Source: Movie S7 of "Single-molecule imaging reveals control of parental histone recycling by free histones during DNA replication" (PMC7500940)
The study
The authors assemble nucleosomes carrying a fluorescent histone on lambda phage DNA, stretch and tether single DNA molecules by both ends in a microfluidic channel, and image them by TIRF microscopy in nucleus-free Xenopus laevis egg extracts. They follow the histones first during origin licensing in one extract (high-speed supernatant, HSS), then during replication in a second extract.

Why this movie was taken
It belongs to a set of five movies (S3 to S7), each with a different labelled histone, filmed in the licensing step only, before replication is started. Here it is recombinant Xenopus histone H4 labelled with Alexa Fluor 647 at position 63 (H4-E63C), shown in yellow. The DNA itself and unlabelled histones are not visible. There are no cells. Single panel; frames about 11 s apart, covering 3 to 14 min of incubation in HSS. Scale bar 2 µm.

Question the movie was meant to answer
How do the position and brightness of the labelled H4 signal on the DNA behave over time in the licensing extract?

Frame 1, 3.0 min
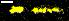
The system is a single lambda DNA molecule, held stretched by both ends and wrapped in places around histone octamers, now bathed in Xenopus egg extract. Only H4 carrying Alexa 647 is visible. H4 pairs with H3 in the tetramer at the heart of each nucleosome, so its signal reports where that core sits. In HSS, ORC, Cdc6 and Cdt1 are known to load inactive MCM2-7 helicases onto DNA, without starting synthesis. The extract also holds histone chaperones, remodelers and a large store of unlabelled histones, which could slide, evict or replace the labelled ones before any fork arrives. The movie asks how much of this happens to H4: movement along the DNA would shift the signal, while eviction would dim it, as would photobleaching.

At 3 min the DNA still carries abundant H4, spread along roughly 9 µm of a molecule about 16 µm long when bare and fully extended. One tract is dense and continuous; beyond a gap of about 1.5 µm, H4 forms a chain of smaller, partly merged clusters. Each cluster probably contains several nucleosomes too close to resolve. The gap carries little labelled H4, but could be bare DNA or hold unlabelled histones, which egg extract is known to assemble onto free DNA. The signal looks saturated here, so early modest losses could be hidden.

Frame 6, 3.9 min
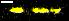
The DNA keeps its H4 through this first minute, with no lasting loss or net movement. The dense tract holds its place and length, the H4-poor gap stays open, and the chain beyond it still covers about the same stretch. Within that chain, breaks open and close from one frame to the next, too reversibly for eviction, which should leave a lasting loss unless labelled H4 is redeposited. More likely, the tethered DNA is jiggling thermally and carrying its nucleosomes with it, with noise in the weaker signal adding to the flicker. The clusters described at 3 min are therefore not fixed groups of nucleosomes.

This stability argues against rapid, wholesale stripping of H3-H4 by the extract, though saturation could still hide modest losses. Small-scale remodelling also remains possible: sliding a nucleosome by 100 bp would move it only about 30 nm, far below what this microscope resolves.

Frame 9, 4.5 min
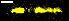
The inner part of the H4-bearing DNA shifts slightly while its nucleosomes keep their order. Between two consecutive frames just after 3.9 min, the gap-facing edges of the dense tract and of the chain both move about 0.3 µm away from the tract's outer end, then stay about there through 4.5 min. The outermost cluster does not keep such a shift, and the tract's outer end moves less. Stage drift would carry all groups equally, and remodelers sliding nucleosomes individually would be unlikely to displace both sides of the gap together. More likely slack redistributed within the tethered molecule, though its anchors are unlabelled and cannot be checked.

Neither H4 group shows lasting loss: their lengths hold, and the break in the chain fills in again, as expected for jiggling DNA. Faint signal recurs within the gap, strongest as a small spot at 4.5 min. It is clearly above the level just beyond either end of the array, so a little labelled H4 probably lies there, as a few bound nucleosomes or as H4 binding briefly. This is not evidence of new deposition.

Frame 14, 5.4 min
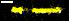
The DNA's inner segment shifts along its axis while the ends of the H4-bearing region stay roughly in place, and H4 shows no lasting loss. By 5.4 min, the gap-facing edges of both H4 groups and the faint signal between them lie about 0.2 to 0.5 µm nearer the dense tract's outer end. That shared direction suggests slack redistributing within the tethered molecule, whose middle can move more than its ends, rather than nucleosomes sliding independently. Most of the shift appears only in the last frame, so it may be another transient fluctuation. The chain now looks almost continuous, but its breaks have closed before, so this is not evidence of added H4.

The faint H4 within the gap recurs from frame to frame and is clearest at 5.2 min, as a spot beside the dense tract. This persistence strengthens the case, left open at 4.5 min, for a few labelled nucleosomes there, although brief binding of free labelled H4 remains possible.

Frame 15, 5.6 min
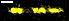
The nucleosome-bearing chain separates into clusters again, most likely because the tethered DNA keeps fluctuating rather than because H4 is leaving. The chain was almost continuous at 5.4 min; one frame (about 11 s) later, a break of roughly 0.5 µm lies near its middle, with faint signal still inside, and a shallower notch divides the H4 nearer the main gap. DNA motion may redistribute the clusters along the axis or change how brightly the evanescent field excites them. Eviction could also open such a break, but earlier ones refilled; only one that stays open would favour loss.

The dense tract keeps its H4, and the gap-facing edges of both groups stay near their 5.4-min positions. The inner shift has therefore lasted at least one more frame, slightly favouring redistributed slack over a momentary excursion. Faint H4 signal remains in the gap, though weaker and close to background.

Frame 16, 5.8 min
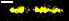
The DNA's inner segment swings back, carrying its nucleosomes with it. The gap-facing edge of the dense H4 tract returns by about 0.2 µm and that of the chain by about 0.4 µm, both away from the dense tract's outer end, while the far tip of the H4-bearing region hardly moves. The inner shift seen at 5.4 and 5.6 min was therefore a brief excursion, not the lasting redistribution of slack I had begun to favour. Such quick, shared reversal fits thermal motion of a tethered molecule better than remodelers sliding many nucleosomes one way and then back.

The 0.5 µm break in the chain has also refilled, leaving only a thin neck, which argues against H4 eviction there. The faint spot in the gap reappears about 0.25 µm along in the same direction as its neighbours, as DNA-bound H4 would, though it remains too near background to be sure. H4 shows no clear net loss.

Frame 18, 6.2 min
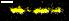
The H4-bearing chain divides again where it had narrowed at 5.8 min. A slim break at 6.0 min widens to about 0.4 µm by 6.2 min, with faint signal still inside. Because this neck has refilled before, eviction is not shown; its return at about the same place suggests a stretch with few labelled nucleosomes, which DNA motion and noise readily push below detection. This qualifies my 3.9-min remark: at least this boundary between clusters may be a real feature of the nucleosome array.

The chain's gap-facing edge also moves back 0.1 to 0.2 µm toward the dense tract, whose own facing edge barely changes, consistent with uneven fluctuation along the tethered DNA. H4 persists in the gap through all frames, supporting a few bound nucleosomes there.

The outermost cluster looks thinner and its tip fainter, and summed H4 signal falls about 10% from 5.8 min, possibly the first dimming. Photobleaching, H4 loss or DNA moving out of the evanescent field could explain this; two frames cannot establish a trend.

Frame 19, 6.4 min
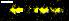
The nucleosome array keeps its H4 layout, while the chain splits at a second place. A narrow cleft, about 0.2 to 0.3 µm wide and still bridged along one side, separates the cluster nearest the main gap from its neighbour. A shallow notch divided this part of the chain at 5.6 min, so labelled nucleosomes may be sparse here too. The cleft is about as narrow as the blur of this dye's light, though, so noise and display contrast probably sharpen it, and one frame cannot show eviction.

The older break farther out persists for a third frame, crossed by a faint strand of H4, which fits sparse labelling more than bare DNA. The outermost cluster looks thicker, but its summed signal is unchanged from 6.2 min and close to its 3-min level, so it shows no net loss so far. The dense tract's core is instead somewhat weaker than before. One frame cannot separate bleaching or loss from fluctuation.

The gap's faint spot lies about 0.3 µm farther from the dense tract, whose facing edge retreats slightly the other way. Uneven DNA motion could do this, but noise or a different H4 molecule could as well.

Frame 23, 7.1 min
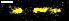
The array keeps its three main H4 groups but gives the first sustained dimming: from 6.7 to 7.1 min its summed signal stays 15 to 20% below the level of the first minutes. The cleft near the main gap still shows at 6.5 min, but H4 bridges it from 6.7 min, so it was not a lasting eviction. The older break farther out narrows, reopens and is faintly bridged again, always at about the same place. This strengthens the case for a fixed, sparsely labelled stretch that flickers around the detection limit.

The dense tract's outer end stays bright through 6.9 min, then its outermost 0.3 to 0.4 µm fades at 7.1 min, leaving only frayed signal. The outermost cluster also looks thinner at 6.9 and 7.1 min. These could be early H4 loss or bleaching, but similar local dimming recovered before, and DNA swinging out of the evanescent field would look the same.

H4 in the gap jumps about 0.5 µm toward the dense tract at 6.5 min while its neighbours barely move, then is hardly detectable at 7.1 min. This weakens my 6.2-min case for stably bound nucleosomes there; brief binding, bleaching or loss of a few labelled molecules fits as well.

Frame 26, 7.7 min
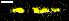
The DNA keeps H4 in all three main groups, but the H4-bearing region now looks slightly shorter at both ends. The dense tract regains its thickness at 7.3 min, so part of the fading at 7.1 min was fluctuation. Its outermost 0.4 µm or so stays faint through 7.7 min, however, while the edge facing the gap advances about 0.3 µm toward the chain. That edge's advance suggests DNA motion as part of the explanation, with modest bleaching or loss of H4 at the outer end also possible.

At the other end, the outermost cluster breaks into beads at 7.3 min and then merges again, its tip about 0.2 µm shorter than at 7.1 min. Sparsely labelled nucleosomes near the detection limit would behave this way. The cleft near the main gap also reopens at 7.5 min and is bridged by 7.7 min, which supports a second poorly labelled stretch rather than H4 leaving and returning. H4 in the gap remains too faint to separate from background.

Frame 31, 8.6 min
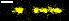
The dense tract's outer end now flickers between weak and half-bright, while the opposite end of the array recovers. The tract's outer part brightens at 7.8 min, dims at 8.0, returns to somewhat over half its starting signal at 8.2 and 8.4, and drops to about a third at 8.6 min, leaving a bright core of about 1.3 µm, down from about 2 µm. The advance of its gap-facing edge at 7.7 min has been undone, so that was fluctuation.

The outermost chain cluster instead becomes thick and bright, its tip reaching about 0.3 µm farther than at 7.7 min. The shortening I noted there was therefore not H4 loss. Because this cluster recovers while the tract's end fades, uniform bleaching alone is a poor explanation. Local eviction, bleaching of an edge with fewer labels, or DNA lingering out of the evanescent field all remain possible.

Both weak stretches in the chain are bridged at 8.4 min and narrow or fray again by 8.6 min, as sparse labelling predicts. H4 in the gap stays weak.

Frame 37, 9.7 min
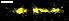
The DNA keeps its three H4 groups in place, but labelled H4 thins unevenly. The dense tract's outermost 0.7 µm stays at roughly 10 to 35% of its starting signal in all six frames from 8.8 min, its first lasting loss of brightness. It fluctuates slightly, highest at 9.0 min, so a little H4 probably remains. The middle chain cluster also weakens, to about two thirds of its start by 9.7 min, and the stretch beyond it is often weak.

The cluster nearest the main gap and the outermost cluster, although patchier, hold on average close to their starting signal. The tract's outer end began brighter than the outermost cluster, so uniform photobleaching should not have darkened it first. Local H4 eviction or that DNA segment leaving the evanescent field explains this better, although gradual bleaching may add to the overall decline.

H4 now recurs as a spot or extension about 0.4 µm beyond the tract's gap-facing side from 9.0 to 9.7 min. Its steady position strengthens the case for a few bound nucleosomes, without showing whether they are original or redeposited.

Both sparse stretches keep opening and bridging at their usual places.

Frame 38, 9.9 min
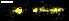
The array keeps H4 in its three main groups, and the outermost cluster shows that labelled H4 remains at its far tip. At 9.9 min that tip brightens over about 0.6 µm where only faint signal remained at 9.7 min. The dimming there was therefore reversible, probably from DNA fluctuating in the evanescent field and signal near the detection limit.

The dense tract's core shifts about 0.2 µm toward its outer end, both edges moving together and its length staying near 1.1 µm, while the chain beyond the gap hardly moves. Local DNA fluctuation fits this better than loss of H4 from one edge. The H4 spot beside the gap-facing edge falls to near background in the same frame. The shift may have carried it into the tract's glare, or a few nucleosomes may have been evicted or bleached, so their stable binding is less certain again. The middle chain cluster stays thin and the cleft near the main gap reopens. Slow H4 thinning thus remains possible there, but this frame does not establish it.

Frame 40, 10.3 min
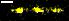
The chain's H4 pattern rearranges while its far tip holds position, so the DNA has probably fluctuated unevenly, with some H4 loss possible. At 10.1 min the middle cluster splits into two weak pieces. One frame later its inner part merges with the cluster nearest the main gap into a bright block about 1.9 µm long, bridging the usual cleft. Beyond it, the older sparse stretch widens to about 1.4 µm, with only faint H4 inside. The block's brightening suggests slack briefly gathered nucleosomes there, but eviction or bleaching could also thin the stretch beyond. This is the widest break so far, yet it spans a single frame. The outermost cluster also beads and narrows again.

The dense tract's core keeps its 1.2 µm length. A spot about 0.5 µm past its outer end persists in both new frames, supporting some H4 retained there, with poorly labelled DNA between. Faint H4 also returns in the gap, at unsteady positions.

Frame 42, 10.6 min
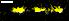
The array regains H4 signal at both ends, so part of the recent thinning was reversible rather than lasting eviction. The dense tract's bright length grows from about 1.2 to 1.7 µm by 10.5 min and 1.9 µm at 10.6 min, reabsorbing the spot beyond its outer end. That outer end returns only to a little over half its starting signal, however, and the whole array to about four fifths, so some loss or bleaching may stand. Bleached dye would not recover, and redeposited H4 would probably come mostly from the extract's unlabelled store. More likely, DNA motion brought surviving nucleosomes back into the evanescent field, or some dyes left a temporary dark state.

The outermost cluster also merges again into a thick, bright patch. The wide break inside the chain narrows as faint H4 spreads across it, but this stretch stays at about half its early signal. H4 in the main gap is too weak here to place reliably.

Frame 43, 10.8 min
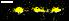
The DNA keeps all three H4 groups, but both ends of the array draw inward, more like DNA motion than histone loss. The outermost cluster's tip and inner edge both move about 0.4 to 0.5 µm toward the middle, with its length nearly unchanged. Eviction or bleaching at the tip alone would shorten it, although tip fading together with brightening of the faint H4 on its inner side could mimic the shift. Meanwhile the chain's bright block stays nearly in place, so the whole molecule has not simply drifted.

The dense tract's bright length falls from about 1.9 to 1.4 µm, mostly at its outer end, which drops back to about a fifth of its starting signal. The 10.6-min recovery there was therefore short-lived. Slack briefly gathering the nucleosomes could explain the tract's compact, rounder form, but its core does not brighten measurably, so partial H4 loss or DNA leaving the evanescent field is not excluded. The dark pinhole in the chain's block is finer than optical blur, so it is not evidence of a nucleosome-free site.

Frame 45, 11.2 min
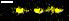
The outermost cluster's inner side draws back from the middle while the rest of the array holds its place. By 11.2 min its inner edge has receded about 0.5 µm and its tip has advanced 0.2 to 0.3 µm, mostly in the last frame, so its bright part is slightly shorter. This largely undoes the inward shift at 10.8 min, as thermal motion or shifting slack would, with some redistribution of signal on its inner side. The chain block's gap-facing edge barely moves, so stage drift cannot explain it.

H4 nearly bridges the older sparse stretch at 11.0 min, then spreads slightly sideways off the DNA axis by 11.2 min. That suggests loose DNA swinging between the clusters, though signal this weak is easily distorted by noise. It also argues against complete H4 eviction there.

The cleft near the main gap reopens and is partly bridged again. H4 in the gap persists about 0.5 µm from the dense tract, brightest at 11.0 min and more spread out at 11.2. That tract's core stays near 1.2 µm, a length it has recovered from before.

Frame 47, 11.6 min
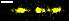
The inner part of the DNA shifts toward the outermost cluster, carrying its nucleosomes. The dense tract's gap-facing edge advances about 0.3 µm at 11.4 min, and by 11.6 min the chain block's gap-facing edge has moved about 0.25 µm the same way, while the tract's outer end barely changes. Movement on both sides of the gap again points to slack or tension shared along one DNA rather than nucleosomes sliding independently.

The outermost cluster first swings inward, its inner edge by about 0.5 µm and its tip by 0.3 to 0.4 µm at 11.4 min, then both return part way. Faint signal lingers at the former tip, so partial dimming there may exaggerate the movement.

The off-axis H4 in the sparse stretch has gone, replaced by one on-axis spot in both new frames. This fits loose DNA pulled back into line, though noise remains possible.

The dense tract's bright part grows from about 1.2 to 1.5 µm, on its gap side, arguing against lasting eviction there. H4 also persists faintly about 0.5 µm beyond its outer end, where a spot appeared at 10.3 min, favouring a few bound nucleosomes.

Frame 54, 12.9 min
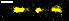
The weakly labelled stretch of DNA inside the chain loses its H4 signal while the groups around it stay put. At 11.8 min this stretch brightens and joins the outermost cluster, but then it fades in steps, to about half its early signal, a third by 12.5 min and about 15% at 12.7 and 12.9 min. Its flanks barely move, so the DNA has not simply been stretched there. Eviction or bleaching of a few nucleosomes would explain this, as would DNA leaving the evanescent field; two dark frames do not prove loss.

The outer piece of the chain's block also dims at 12.9 min, widening the break to about 1.7 to 1.9 µm. That piece had dimmed at 11.8 and 12.3 min and recovered each time, so its change is not yet evidence of eviction.

The gap-facing edges of the dense tract and chain block keep about the 0.3 µm displacement they gained at 11.4 to 11.6 min. It is the first shift to last over a minute, so tension or slack has probably settled differently along the DNA.

The dense tract holds 1.5 to 1.7 µm of H4, and the outermost cluster keeps its full starting signal. Faint H4 recurs about 0.4 to 0.8 µm into the main gap, strengthening the case for bound nucleosomes.

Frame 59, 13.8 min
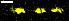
The DNA still carries H4 in its three main groups near the end of the licensing incubation, and the chain block again shows reversible dimming rather than eviction. Its outer piece, dim at 12.9 min, is a weak spot at 13.1 min, rejoins the block by 13.3 min, fades at 13.6 min and returns at 13.8 min across the familiar cleft. Nucleosomes there probably remain bound while DNA motion and sparse labelling make them flicker.

The stretch beyond regains only faint specks, staying at or below a quarter of its early signal in every frame since 12.7 min. H4 loss or bleaching there is now the likelier reading, though the two cannot be told apart. H4 in the main gap also falls to background by 13.6 min, weakening my 12.9-min case for stable binding. Faint H4 recurs past the dense tract's outer end, favouring a few bound nucleosomes.

Overall, the H4 groups keep their order for nearly 11 minutes, with shifts of no more than about 0.5 µm, and about 70% of the summed signal remains. The loss is local: the dense tract's outer end and the sparse stretch have faded, while the outermost cluster is about as bright as at the start. HSS therefore does not strip or widely relocate most of this H4, although short slides and modest exchange remain undetectable.

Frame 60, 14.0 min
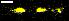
The outermost H4 cluster dims and breaks up in this frame, while the rest of the array keeps its histones. Its inner 0.9 µm or so, bright at 13.8 min, fades to a small spot, leaving a shorter bright patch farther out, yet fragments still span nearly its former length. The cluster had held its starting brightness until 13.8 min and now falls to about two thirds of it. Loss of several H4 molecules within 11 s is possible, but this cluster beaded and recovered at 7.3 and 10.3 min, so DNA motion out of the evanescent field is likelier. The movie gives no later frame to test recovery.

The dense tract holds about 1.7 µm of H4, with spots again beyond its outer end. The chain block bridges its cleft once more, while its gap-facing edge retreats about 0.2 µm, within earlier fluctuations. A speck of H4 also appears in the sparse stretch, arguing weakly against complete loss there. My overall conclusion stands: most H4 keeps its place through licensing. This last dip in the outer cluster rests on a single frame and is not evidence of a lasting loss.

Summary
H4 pairs with H3 at the core of each nucleosome, so Alexa 647-H4 reports where parental H3-H4 sits on one tethered lambda DNA. In HSS, helicases are known to load without synthesis, while chaperones and remodelers could evict or slide histones; none of these is visible here. At 3.0 min H4 covered about 9 µm as a dense tract, an H4-poor gap and a clustered chain. The groups kept their order throughout. Reversible swings (5.4 to 5.8 and 10.6 to 11.4 min) and refilled breaks suggest fluctuating DNA rather than sliding nucleosomes. One shift lasted: from about 11.5 min both edges facing the gap stayed about 0.3 µm farther toward the outermost cluster.

H4 signal thinned, but locally. The array held its brightness until about 6 min, then declined to roughly 70% by 13 to 14 min. The dense tract's outermost 0.7 µm fell to about 30% or less from 8.6 min, recovering only briefly near 10.5 min, and the chain's sparse stretch fell to about 15% after 12.7 min. The outermost cluster kept its starting brightness until the last frame. Typical tract length went from about 2.2 to 1.7 µm.

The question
The movie answers this mostly. Position: at 3.0, 5.8, 8.6, 10.8 and 14.0 min the dense tract, chain block and outermost cluster stand in the same order near their original places, with shifts of 0.1 to 0.5 µm, mostly reversible. H4 is not widely relocated or stripped. Brightness: the displayed signal falls by about 30%, mainly at one tract end and in weak stretches. In the paper's matching movies, labelled H2A falls below half its signal by about 5.4 min and to about a tenth by the end, H2B below half by 8 min and to a few percent, whereas H3 labelled at two positions keeps about 65 to 75%. H4 thus behaves like H3, as expected for one tetramer, and H2A-H2B dimers are known to leave nucleosomes more easily than the H3-H4 core [PMC5876634]. H2B carries the same dye, so a loss as fast as its own would have been seen here if imaging was similar. Each movie shows one molecule, and saturation hides changes inside bright groups. Bleaching, eviction and DNA leaving the evanescent field cannot be separated, and sliding below about 0.2 µm would be missed.

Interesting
First, H4 fades unevenly. The tract's outer end started brighter than the outermost cluster yet faded while that cluster held, so uniform bleaching is a poor explanation. Local eviction or a segment lifting out of the evanescent field is likelier; confidence is moderate that fading is local, low for its cause. Vary laser exposure, use unsaturated raw intensities and deplete H3-H4 chaperones.

Second, the main gap stays H4-poor, although faint spots recur there, clearly above background before 7 min. It might hold bare DNA, unlabelled nucleosomes assembled by the extract or a sequence disfavouring assembly; lambda's GC content is known to differ between its halves. I am confident the gap persists, but not of its cause. Orient the DNA, stain it afterwards, and compare gap positions across many molecules.

Third, H4 groups beside the gap move together while the ends stay put, and the last such shift persists. Slack redistributing along the DNA is likely, with moderate confidence. New unlabelled nucleosomes drawing in DNA is an alternative, since interphase egg extract compacts DNA held in optical tweezers by about 60% [PMC10041109]. Vary tether extension, add fixed surface markers, and compare buffer with extract, with and without ATP.

